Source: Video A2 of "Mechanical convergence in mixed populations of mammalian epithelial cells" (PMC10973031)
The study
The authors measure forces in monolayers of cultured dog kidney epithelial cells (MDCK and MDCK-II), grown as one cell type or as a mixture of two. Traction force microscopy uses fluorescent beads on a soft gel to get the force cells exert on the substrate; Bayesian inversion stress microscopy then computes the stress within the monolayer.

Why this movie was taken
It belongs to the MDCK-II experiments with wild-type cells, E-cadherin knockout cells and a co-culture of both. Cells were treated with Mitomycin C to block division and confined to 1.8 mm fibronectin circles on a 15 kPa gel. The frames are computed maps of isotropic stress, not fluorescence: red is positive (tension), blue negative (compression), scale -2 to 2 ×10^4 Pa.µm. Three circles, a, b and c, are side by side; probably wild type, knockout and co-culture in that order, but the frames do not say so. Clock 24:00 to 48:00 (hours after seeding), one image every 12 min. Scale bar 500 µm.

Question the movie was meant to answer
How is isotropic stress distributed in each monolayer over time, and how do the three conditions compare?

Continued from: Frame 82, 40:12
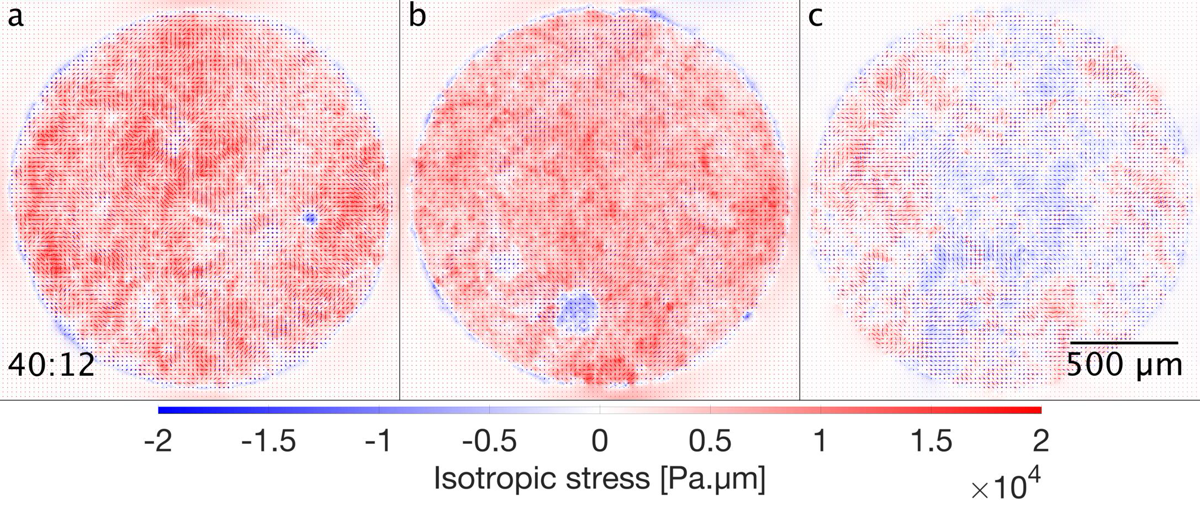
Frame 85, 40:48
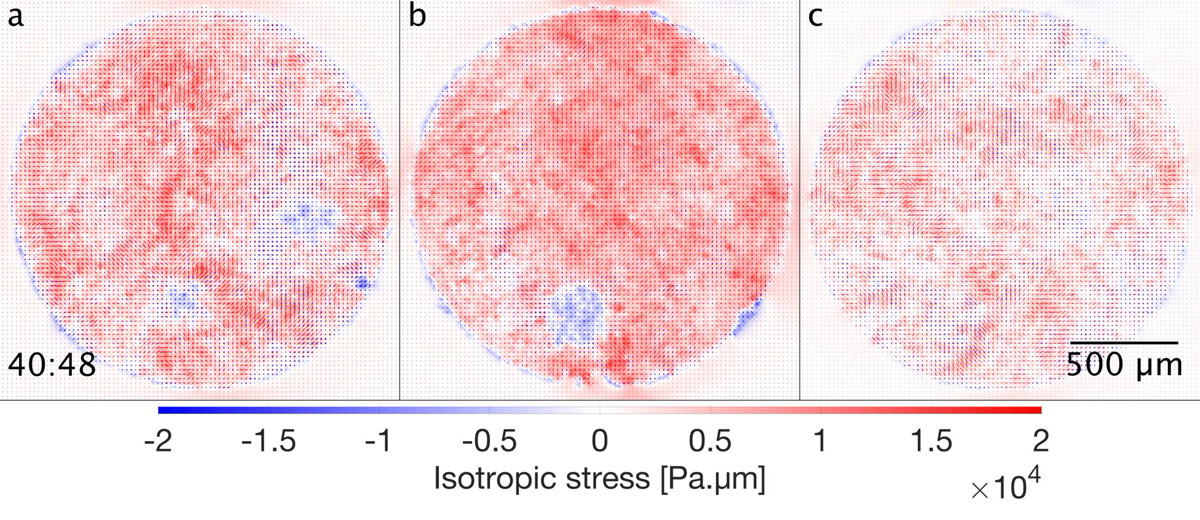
Sheet a's cells lose load at several separate sites, each following a similar course: a compact, strongly compressive spot that widens as it weakens. The spot seen at 40:12 grows by 40:24 and spreads by 40:48 into a weakly compressive patch about 250 µm across; a second appears at 40:24, then widens and weakens, and a third is present near the margin by 40:48. Small gaps opening and retracting would fit, since a cell-free gap carries almost no stress, but extrusion or domes cannot be excluded. The first two sites carried only average tension beforehand, so overload is a less convincing trigger here than at the 39:36 spot.

Sheet b's patch persists and widens to about 330 µm by 40:36-40:48, favouring a tear or spreading detachment there, while the surrounding cells stay tense. The nearby margin begins to indent between strongly tense cells by 40:48, and a compressive margin segment elsewhere grows to about 200 µm, so edge cells may be losing their grip.

Sheet c's compressive band strengthens to 40:36, then weak tension returns almost everywhere within 12 minutes. Several small tense foci survive the reversal, which strengthens the case for reference drift superimposed on a steadier cell-scale pattern.

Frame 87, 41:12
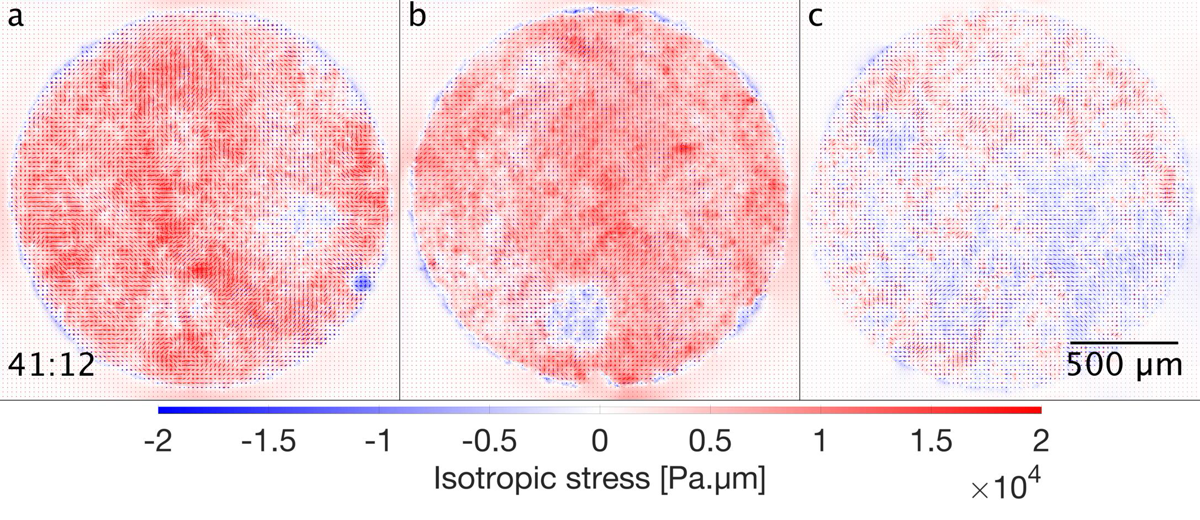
Sheet a's cells pull harder across most of the circle, and by 41:12 their tension matches b's, partly because b's average has fallen by nearly half since 24 h. One of a's unloaded sites, lying among tense cells, regains about half the surrounding tension by 41:12. MDCK cells typically crawl only tens of micrometres per hour, so resealing a hole that fast is unlikely, and my small-gap reading for that site now looks weaker than brief relaxation or loosened adhesion. The broader patch loses much of its compression but stays unloaded. The margin spot instead grows more compressive and compact, about 80 µm across. An empty gap should sit near zero, so crowded or extruding cells, or a local tracking error, fit better.

Sheet b's patch, an hour old, has almost stopped widening: it grew by roughly 100 µm in its first half hour but little since, to about 350 µm, so any tear there has stalled. The margin indentation stays small, and the compressive margin segment shrinks, so those edge cells may be regaining their grip.

Sheet c's weak tension thins by 41:00, then gives way to compression over much of one side by 41:12. Since a strengthens, the cause is again probably specific to c, possibly its own reference drift.

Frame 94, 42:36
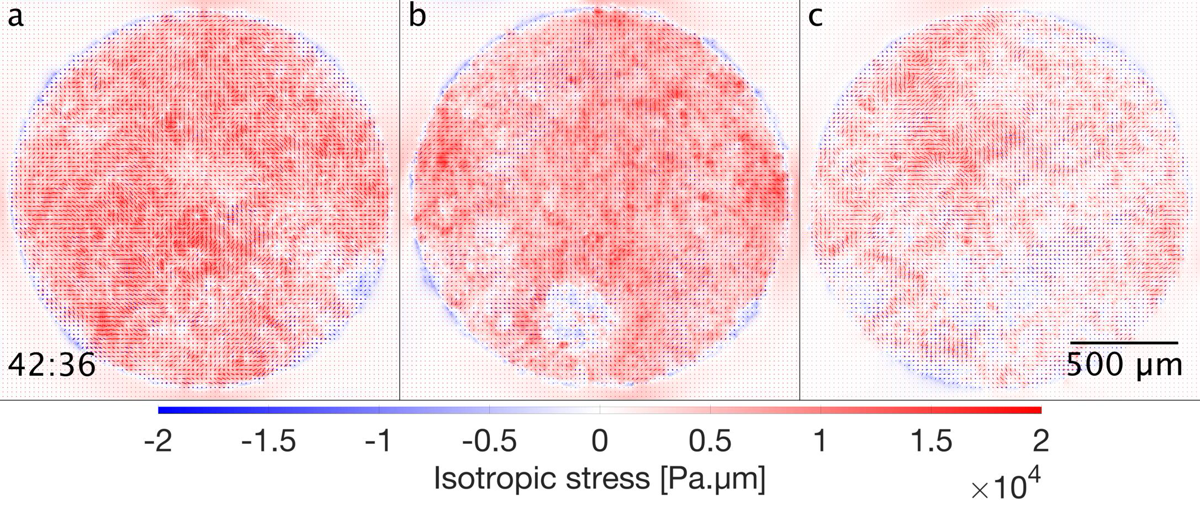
Sheet b keeps a large group of cells, or a gap between them, unloaded while the cells around it stay tense. The patch stays sharply bounded and about 330-350 µm across, now almost two and a half hours after it appeared. Its compression fades toward mixed, near-zero stress by 42:36, which fits a stalled gap somewhat better than crowding, although a dome or loosened cells remain possible. At the nearby margin the indentation persists to about 42:00, then smooths out, so edge cells probably re-gripped the fibronectin.

Sheet a's cells reload the broad weak patch gradually, again suggesting reversible relaxation rather than a tear. Its compact margin spot persists to 42:00, then softens into a weak, mildly compressive zone, so any crowding there has eased.

Sheet c's cells keep patchy tension on one side while compression shifts and recurs on the other until 42:24. Within 12 minutes, weak tension then covers most of the sheet, but the formerly compressive side stays weakest. That suggests a real regional difference in contractility or crowding, perhaps with reference drift superimposed.

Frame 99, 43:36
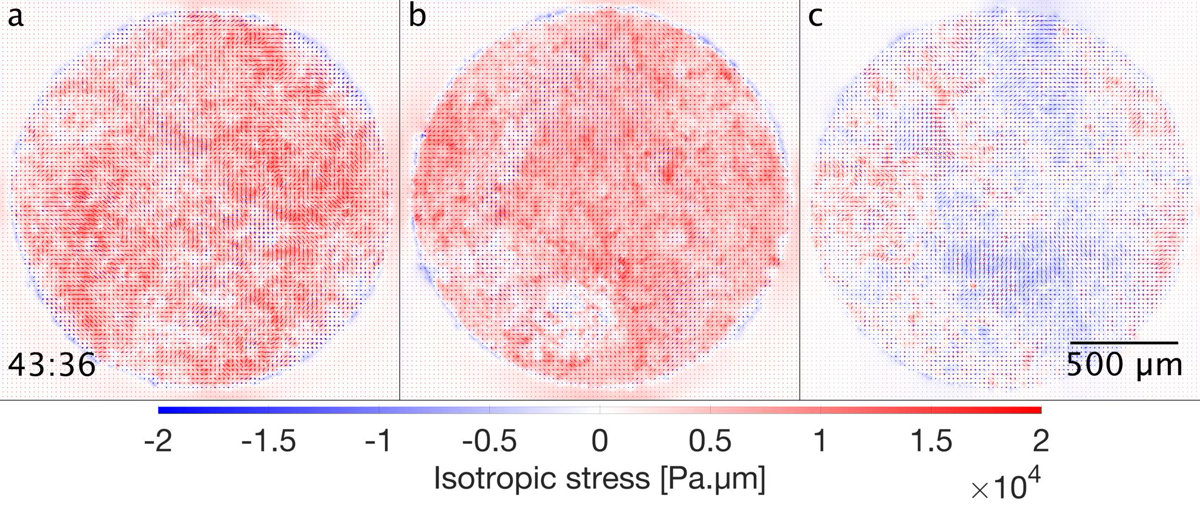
Sheet c's cells lose their brief sheet-wide pull, and the side that was weakest at 42:36 again becomes the most compressive. Tension drops at 42:48, partly returns by 43:12, then gives way by 43:36 to a compressive zone about 600-700 µm across, with another reaching the margin. A branched tense domain and a small focus amid the compression keep their places from 43:12 to 43:36. This supports a stable cell-scale contractility pattern, with reference drift or slower regional unloading probably laid over it.

Sheet b's patch remains unloaded after almost three and a half hours, but small tense spots now appear inside and its compression fades. Some cells may be pulling there again, weakening the simple empty-gap reading, although inversion noise is possible. A weak zone also opens along the neighbouring flank by 43:36, so b eases locally.

Sheet a's cells reload the centre and shift load into a tense domain on one flank, while the former margin spot fades, consistent with reversible relaxation.

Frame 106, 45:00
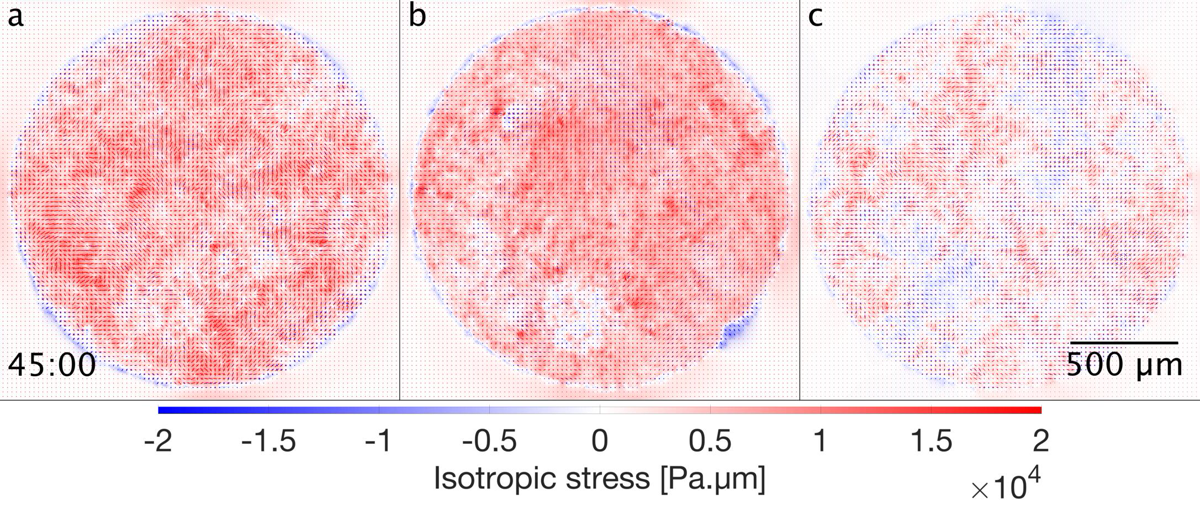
Sheet c's cells return to a weak, patchy pull without settling there. The compressive zone shrinks by 44:00, recurs as a band in the same region at 44:24, then breaks up. Weak tension spreads across most of the sheet by 44:48 and thins by 45:00. The branched tense domain keeps roughly its place to 44:24, again supporting regional differences in contractility or crowding, with reference drift a likely contributor to the abrupt 44:48 step.

Sheet b's patch is still unloaded after almost five hours. Its compression returns at 44:00 and then fades, so my suggestion that cells were resuming their pull inside is only weakly supported. At 45:00 a strongly compressive spot about 100 µm across appears at the margin, and a smaller unloaded spot lies beside a tense interior focus. Edge cells may be losing grip, but persistence is needed.

Sheet a slackens at 44:00 and reloads by 44:24, while its weak patches shift between cell groups, consistent with reversible relaxation.

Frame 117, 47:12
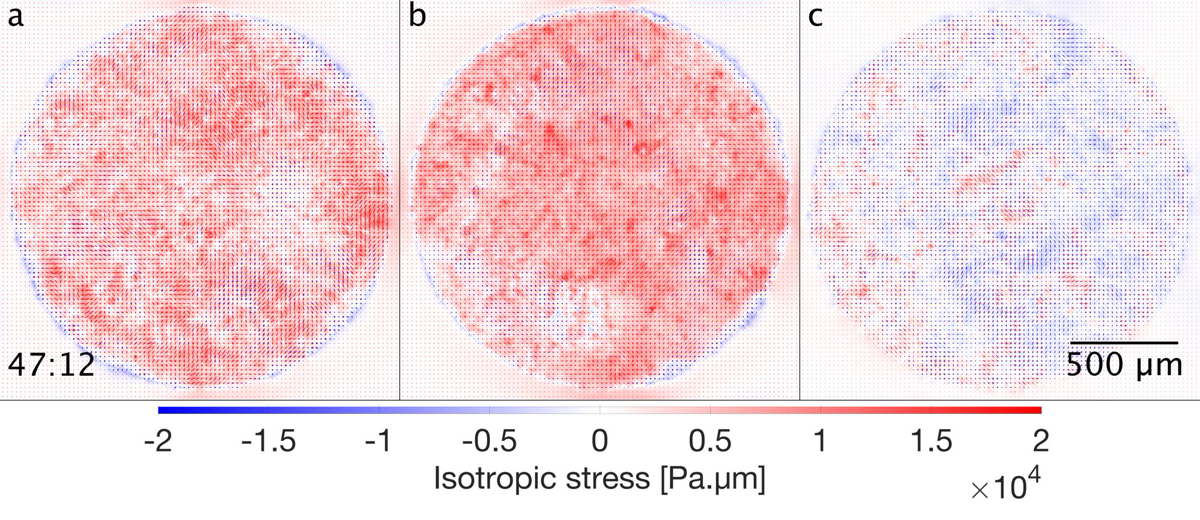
Sheet c's cells again fail to keep a sheet-wide pull. Compression spreads over about half the circle by 46:00 and gives way to weak tension by 46:24, except in one compact patch. By 47:12 it covers most of the interior. A tense domain, at most 200 µm across, comes and goes at one place from 46:24 to 47:00, then disappears, and compression shifts between regions, so my stable regional contractility pattern looks too strong. Short-lived coordination among cell groups, with reference drift laid over it, fits better, since a and b stay tense.

Sheet b's cells strengthen their pull by 46:48, and its seven-hour-old patch begins to refill: from 46:36 the unloaded area shrinks from about 350 to 200 µm across as cells at its rim regain tension and small tense spots appear within, although its core stays nearly unloaded. A gap may be slowly closing or loosened cells re-attaching. The 45:00 margin spot has faded by 45:24, and another, at 46:36-46:48, is equally brief, giving little support for lasting grip loss.

Sheet a's cells reload the weak patch near one margin, while a new weak zone about 300 µm wide opens between centre and another margin from 46:24. Tense edge cells flank it, so load is probably being redistributed again.

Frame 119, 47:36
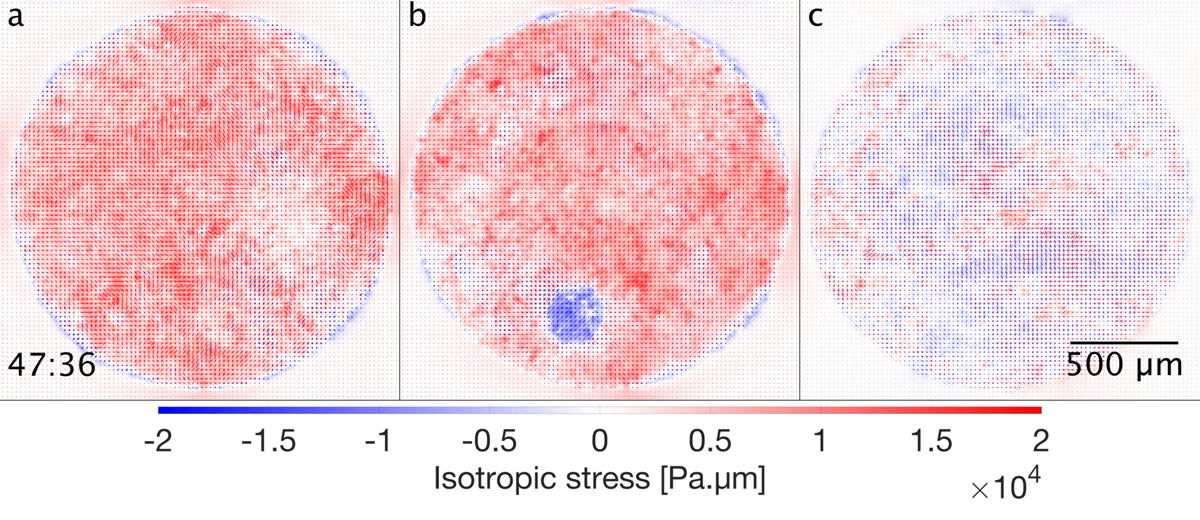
Sheet b's patch, which had begun to refill, abruptly becomes strongly compressive. Only a small compressive spot, tens of micrometres across, lies near its middle at 47:24; 12 minutes later compression fills about 270 µm, while the surrounding cells stay tense but ease slightly. This is the third abrupt failure at this one place, and the disc shares its centre with the earlier patches, so something local keeps it weak. My stalled-gap reading now looks weaker, because an empty gap cannot carry compression. Cells may remain there and be squeezed by neighbours, or a fluid-filled dome may have formed or collapsed. However, compression this strong, sharply bounded and sudden could also be a local bead-tracking failure, or an inversion error if cells detached there, and one frame cannot separate these.

Sheet a's cells slacken at 47:24, then pull harder across most of the circle by 47:36. The weak zone between centre and margin remains, so load is still unevenly shared.

Sheet c's cells stay weakly loaded. A compressive band and small tense groups near the centre roughly keep their regions while changing shape, so some cell-scale pattern lasts at least 24 minutes.

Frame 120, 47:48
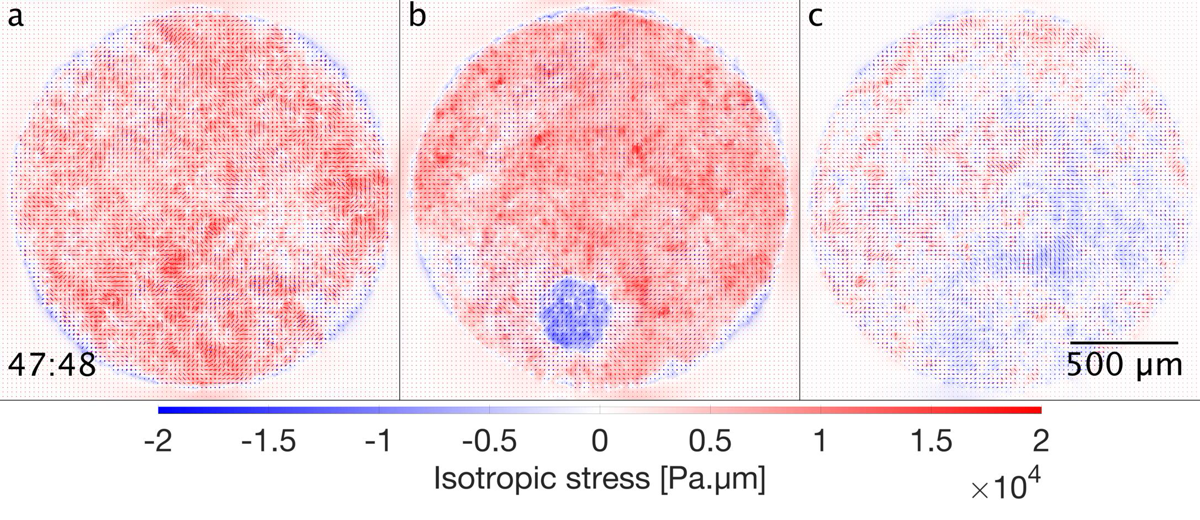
Sheet b's compressive patch persists and spreads, so the change at 47:36 was not a single-frame glitch. It grows from about 250 to 320 µm across and becomes rounder, with a thin weakly loaded rim, while cells beyond stay strongly tense. Squeezed or crowded cells could produce this, but so fast and even an expansion also fits a fluid-filled dome. In MDCK domes the lifted cells are stretched, so compression there would be an artefact of an inversion that assumes a flat, attached sheet. A spreading detachment or bead-tracking failure also remains possible.

Sheet a's cells lose part of the pull gained at 47:36: weak patches open beside the centre and toward the margins, while other groups stay tense, continuing its uneven load sharing.

Sheet c's compression gathers on one side as weak tension returns on the other. The compressive band partly keeps its place, but the small tense groups near the centre largely disappear, so the tense part of that pattern was short-lived.

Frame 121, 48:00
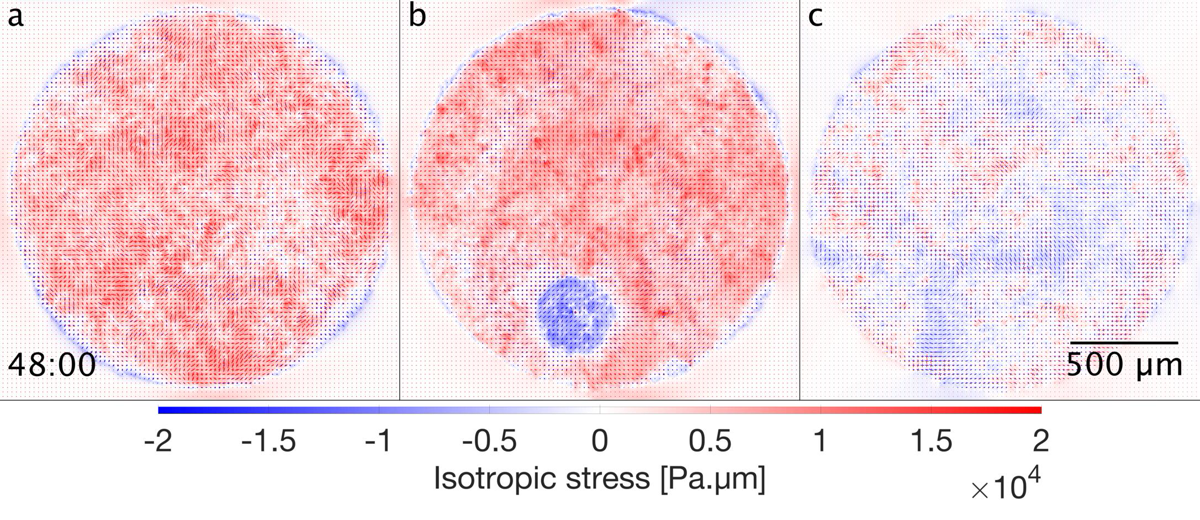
Sheet b's compressive patch persists for a third frame but its growth slows, from about 320 to 350 µm across, and its interior compression becomes weaker and more mixed. A round, sharply edged region that expands fast and then slows still fits a dome or spreading detachment better than crowding, though bead-tracking failure cannot be excluded. The cells beyond it stay tense, slightly less than before, so the damage or lifting remains local.

Sheet a's cells spread their load more evenly: the intense group below the centre softens while weak patches around it refill, leaving mainly the weak zone between centre and margin.

Sheet c's cells lose the tension that had returned on one side, as compression reaches the margin there and the central band persists.

The movie ends with a and b about equally tense and c near zero to slightly compressive. Sheet b has lost about half of its starting tension over the day, while a, after its early pulse, ends near its starting level. If b is the knockout, E-cadherin loss did not prevent strong tension but the excess did not last, and the co-culture in c pulled less than either pure sheet; reference drift still limits that comparison.

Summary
MDCK-II cells pull on the gel through actomyosin and integrin adhesions and on each other through junctions, so tension within the sheet can be inferred from traction. With division blocked, changes should mainly reflect contractility, adhesion, movement or cell loss, plus measurement drift.

At 24:00 all three sheets are mainly tense: b most, a moderate, c weakest. Sheet a doubles its tension to match b at 24:36, relaxes within about two to three hours, and then fluctuates around a steady level while weak zones open and reload. Sheet b loses about half its tension over the day, mostly gradually, so that from about 41:00 a and b overlap. Its margin retracts into a notch (28:36 to about 32:00) and recovers by 33:24. One interior site fails three times: it unloads at 27:00 and reloads by about 34:36, unloads again at 40:12 and only begins to refill after 46:36, then turns strongly compressive at 47:36 and spreads to about 350 µm by 48:00. Sheet c drifts from weak tension to an average near or just below zero, alternating between tension and compression on the way. Many of its swings are too abrupt to be purely cellular, but the three sheets do not swing together.

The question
The movie answers this partly. Isotropic stress is mostly tensile in a and b, uneven at scales from a few cells to hundreds of micrometres, and continually redistributed; c has weak, patchy stress that changes sign. The ranking b > a > c holds for most of the first 16 hours, apart from a's early peak, but from about 41:00 a and b are similar while c is near zero or compressive. Sheet b keeps its pattern of tense and weak regions for hours, whereas a's and c's patterns largely rearrange within about two. If the panels run wild type, knockout, co-culture, losing E-cadherin did not abolish tension and went with higher tension at first (E-cadherin loss raises contractility in mouse mammary cells, PMC6707221), and mixing gave less tension than either pure sheet. The unlabelled panels, one circle per condition, possible reference drift and lack of cell images prevent a firm comparison or mechanism.

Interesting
1. Sheet b unloads at the same place at 27:00, 40:12 and 47:36. Before the first two events the site was among the most tense in the sheet, as was a's site before its 39:36 spot; three other spots in a arose under only average tension. Overload may trigger some failures, while a lasting weak point (poor adhesion, an unhealed gap, a gel or bead defect) could explain the recurrence. High confidence in the location, low in the cause. Test: image junctions, paxillin and the bead layer at the site, and partially inhibit myosin.

2. Sheet b's patch becomes a round, sharp-edged compressive disc from 47:36. A dome, detachment or bead-tracking failure could explain it; an empty gap should not carry compression, and cells in MDCK domes are stretched (PMC10690596), so either would make the compression an inversion artefact. The change is clear across three frames, but its meaning is uncertain. Test: confocal z-stacks with live beads, and ouabain to block fluid pumping.

3. Sheet c, if the co-culture, pulls less than either pure sheet, so stresses would not simply average; contacts between unlike cells might lower contractility or transmit load poorly. Low confidence. Test: replicate circles with labelled cell types, varied mixing ratios, and reference images checked against cell-free gel.

